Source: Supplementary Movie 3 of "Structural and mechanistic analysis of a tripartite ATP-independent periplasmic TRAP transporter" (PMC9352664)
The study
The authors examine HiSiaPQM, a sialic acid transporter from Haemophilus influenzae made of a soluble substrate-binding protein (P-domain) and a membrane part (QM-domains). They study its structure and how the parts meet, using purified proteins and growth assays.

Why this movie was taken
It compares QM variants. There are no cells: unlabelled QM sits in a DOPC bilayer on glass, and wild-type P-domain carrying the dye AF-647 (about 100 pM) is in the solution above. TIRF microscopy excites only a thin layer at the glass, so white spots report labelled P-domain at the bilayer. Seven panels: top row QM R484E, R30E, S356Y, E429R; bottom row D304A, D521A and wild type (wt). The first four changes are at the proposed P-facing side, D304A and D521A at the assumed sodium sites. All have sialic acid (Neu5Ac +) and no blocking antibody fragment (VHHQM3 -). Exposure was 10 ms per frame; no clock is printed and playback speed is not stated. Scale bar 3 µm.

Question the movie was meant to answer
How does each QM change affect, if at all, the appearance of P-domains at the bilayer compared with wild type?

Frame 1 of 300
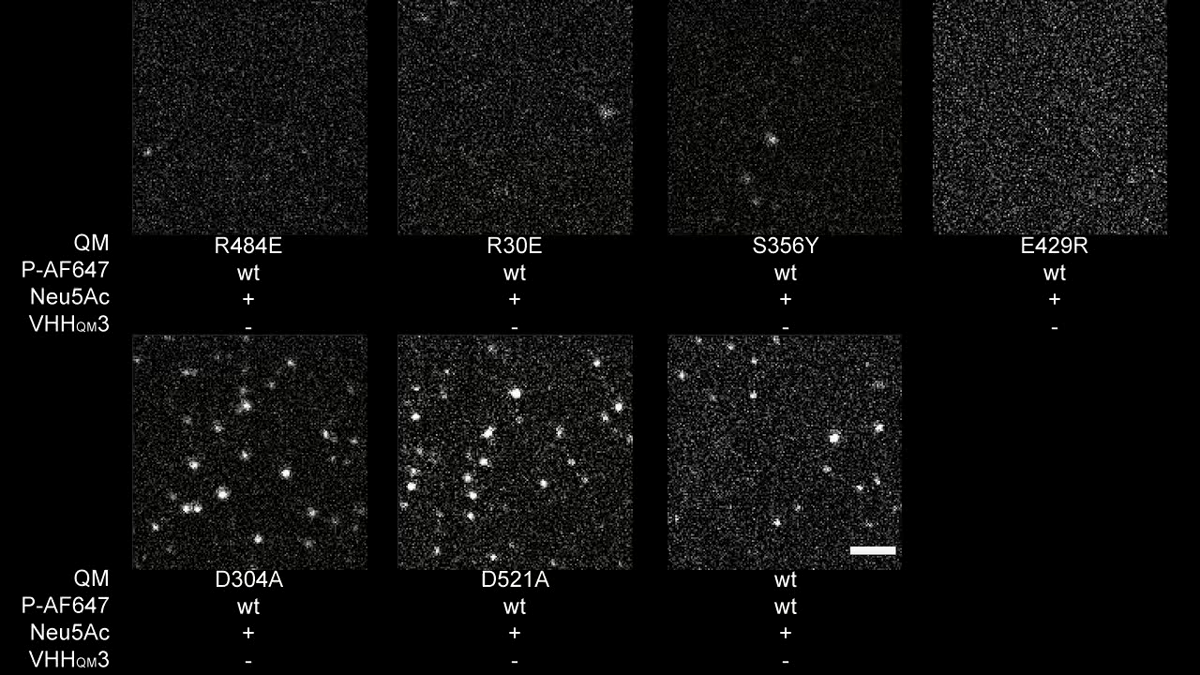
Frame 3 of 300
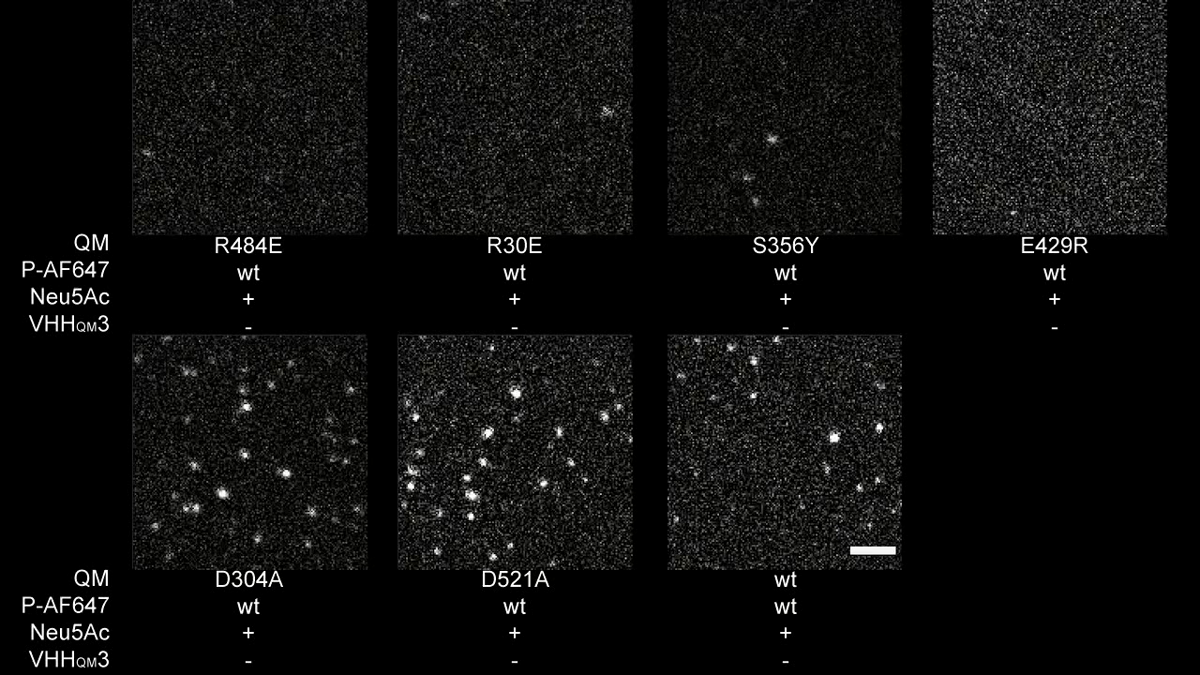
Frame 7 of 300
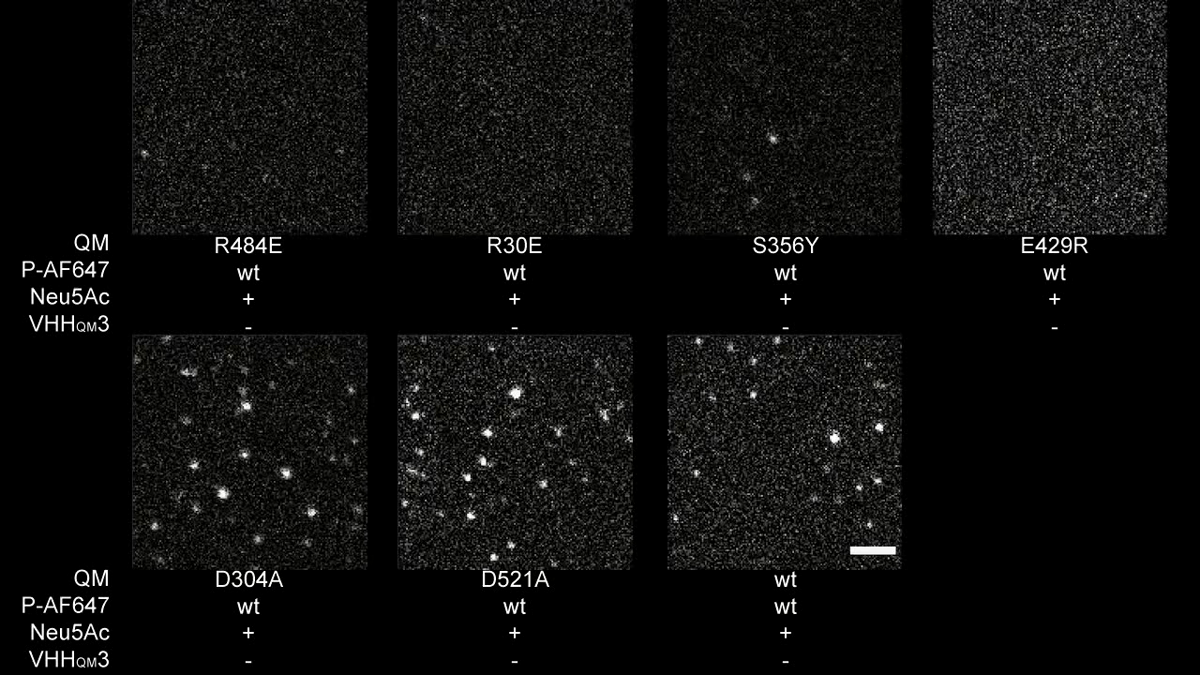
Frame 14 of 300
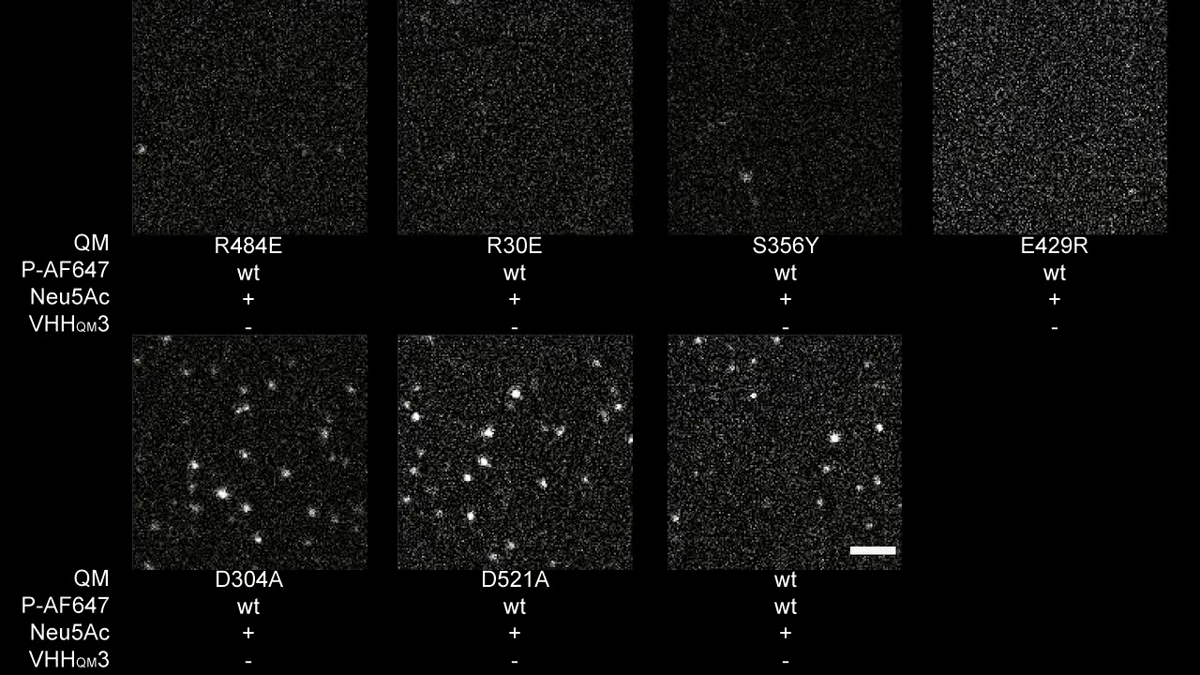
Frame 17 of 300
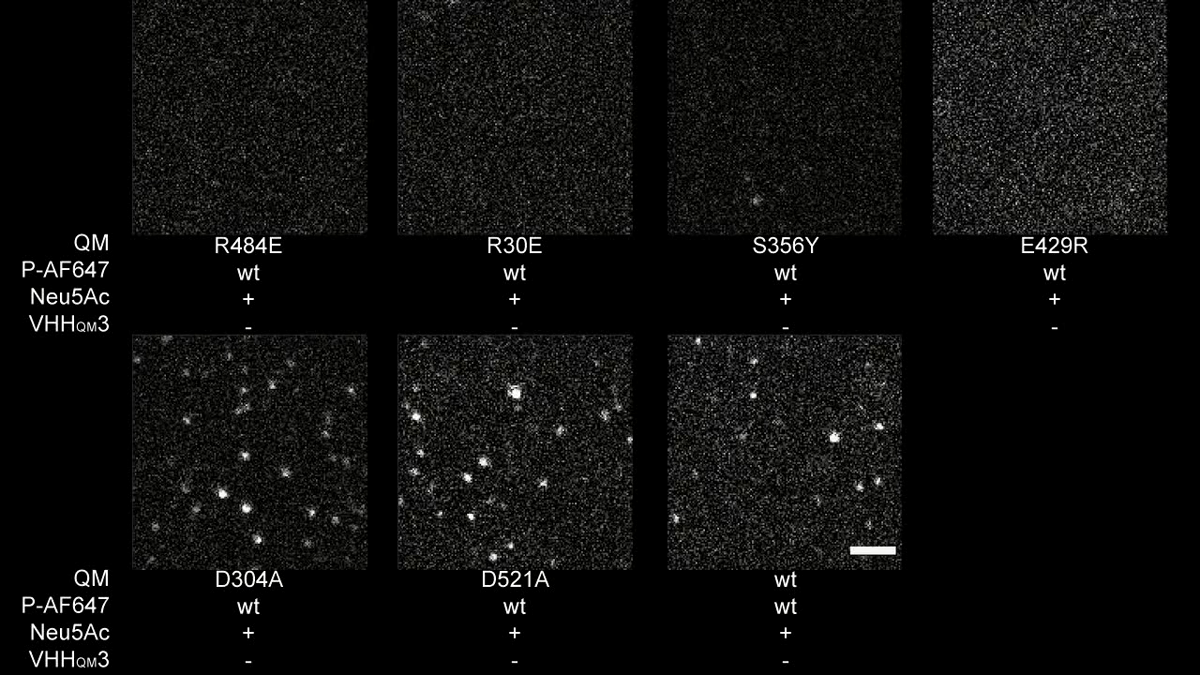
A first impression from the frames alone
R484E's clear P-domains are mostly mobile, unlike the pinned majority on permissive bilayers. R484E's early edge molecule shifts between exposures, and its late one travels about 3 µm before stopping. A faint signal near 89-95 may be the spot seen at 103 and 112 at displaced positions, which would make a third mobile one. On permissive bilayers most spots keep their place, and old sites light up again exactly, which suggests QM there is pinned. If QM is pinned, a wandering P-domain is probably held by lipid or by loose contacts rather than by QM. R484E would then have lost the docked mode, and its few spots would be residual lipid association. Different QM mobility in that bilayer is the main alternative.

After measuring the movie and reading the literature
Two bright R484E molecules wander; already plotted
In the single R484E field shown, the two bright partner proteins do wander across the membrane, but dimmer ones stay still, wanderers also occur on membranes that bind the partner, the cause is untested, and the authors already plotted these tracks.

What cannot be tested comes first. QM is unlabelled in this movie, R484E appears in one field of one movie, and no other movie opened contains it. Why its molecules move is therefore untested.

The wandering is real. Both bright P-domains on the R484E bilayer move (2 of 2). One shifts about 0.25 µm per frame at the left edge, frames 1-31. The other travels from the lower edge to the left edge in frames 119-167, about 3 µm net, then stops to frame 300. Once stopped, at equal brightness, it jitters by only 0.1 µm, so noise is not the cause. A third, dimmer one at frames 89-105 probably moves too.

The contrast is narrower than stated. R484E also carries dim spots that stay put for tens to nearly two hundred frames. Over all tracks 6 of 14 are mobile, not most. D521A has 19 of 63 and wild-type QM without sialic acid 11 of 34, not distinguishable; D304A has 10 of 57, borderline; wild type with sialic acid, 2 of 30, is clearly lower. Among tracks starting after frame 60, D304A and D521A are one-third mobile against 4 of 9.

Some measurements favour the first reader. Among bright tracks R484E is 4 of 5, against 4 of 36, 7 of 35 and 2 of 20 in D304A, D521A and wild type. Those five R484E tracks are only two molecules, so the statistics overstate it, but the direction is theirs. E429R's only track and two of three VHH-blocked tracks are also mobile.

Others oppose the lipid account. S356Y and R30E also lose P binding, yet their residual spots are mostly fixed (1 of 8 and 0 of 2 mobile). The second R484E wanderer ends pinned. Wild-type QM is largely fixed in Movie 1, but nothing shows this for R484E QM. Contacts with several QMs, loose lipid contact and local bilayer differences all remain open; a test for patches of mobility was weak.

The source paper already plots these R484E tracks in Supplementary Figure 19h, beside mobile tracks for D304A and D521A. Its peer-review file describes mostly immobile signals with rare mobile tracks, possibly contacts with several QMs in sequence. A later paper from the same group reports highly mobile locked-closed P-domains in this assay and leaves their meaning open.

Conclusion: real motion in two bright molecules, an overstated contrast, an unsupported mechanism, and tracks already in print. Mobile fractions over the 90 recordings per condition would decide whether R484E differs.

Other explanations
Rivals 1-3 are physical mechanisms of wandering and can overlap the best reading; their odds are not meant to sum with it.

1. Lipid-held or loosely held P after R484E loses docking (first reader): about 15%. For: bright-only contrast; VHH-blocked 2/3 and E429R 1/1 mobile; displaced QM-free tracks in Suppl. Fig. 19d; wt QM pinned (image correlation 0.97 falling to 0.80 while bleaching). Against: S356Y 1/8, R30E 0/2, E172R 0/4, S60R 1/6 leave mostly fixed spots; D521A and wt without Neu5Ac carry as large a mobile share; the wanderer later arrests. QM-free movie tracks are short and weak (3 tracks). Needed and not runnable: labelled R484E QM, more R484E and QM-free fields.

2. Sequential contacts with several QMs (authors' account): about 25%. For: wandering on D304A, D521A and wt without Neu5Ac, apparent D 1.0-1.3 µm²/s, R484E 1.8, if frames are 10 ms apart; arrest at the end. Against: few wanderers on wt with Neu5Ac (2/30); wandering also in the VHH-blocked field.

3. Bilayer or QM mobility differing between preparations or patches: about 25%. For: wt with and without Neu5Ac differ (1/30 and 11/34) with the same QM, though substrate differs too. Patch test run: mobile tracks lie closer together than shuffled labels only weakly (D304A p=0.06, wt without Neu5Ac p=0.05, D521A p=0.23), so patches are not established.

4. Noise, drift or linking: under 5% for the two bright wanderers (arrested spot 99 nm at equal brightness; other spots do not co-move). May explain some dim tracks.

5. Pinned spots present at frame 1 inflating the immobile share on permissive bilayers: partly supported (D304A 5/15, D521A 8/24, R484E 4/9 for late arrivals), but wt stays low (1/11).

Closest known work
PMC9352664 (opened; source) is nearest: the same R484E tracks in Suppl. Fig. 19h; immobile majority and mobile minority stated. Left as new: only the per-panel counts and the arrest of one wanderer, both from one field.
PMC10774421 (opened; same group, transporter and assay): disulfide-closed HiSiaP shows 'a significant fraction of highly mobile SBPs', possibly by quickly finding another matching QM; significance left open. Differs: P-domain lock, not QM R484E.
PMC4671060 (opened): C2 domains diffuse and hop on supported bilayers, D about 1.7 µm²/s for monomers. Same kind of motion, but a lipid-binding domain.
PMC10942642, PMC9971032, PMC11801797: search hits, not opened.

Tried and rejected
Repeated frames: none. Drift: other fixed spots do not share the wander. Localisation noise: rejected for bright tracks. Threshold, length and link distance varied: R484E stays mixed except at the highest threshold, 4/4, where its dim fixed spots drop out. Late arrivals only. Fragment merging and brightness matching: the bright-only contrast survives, against my reading, on two molecules. Patch clustering of mobile tracks, first judged by eye: not established when tested. Wt of Movie 2 as a replicate: same recording.

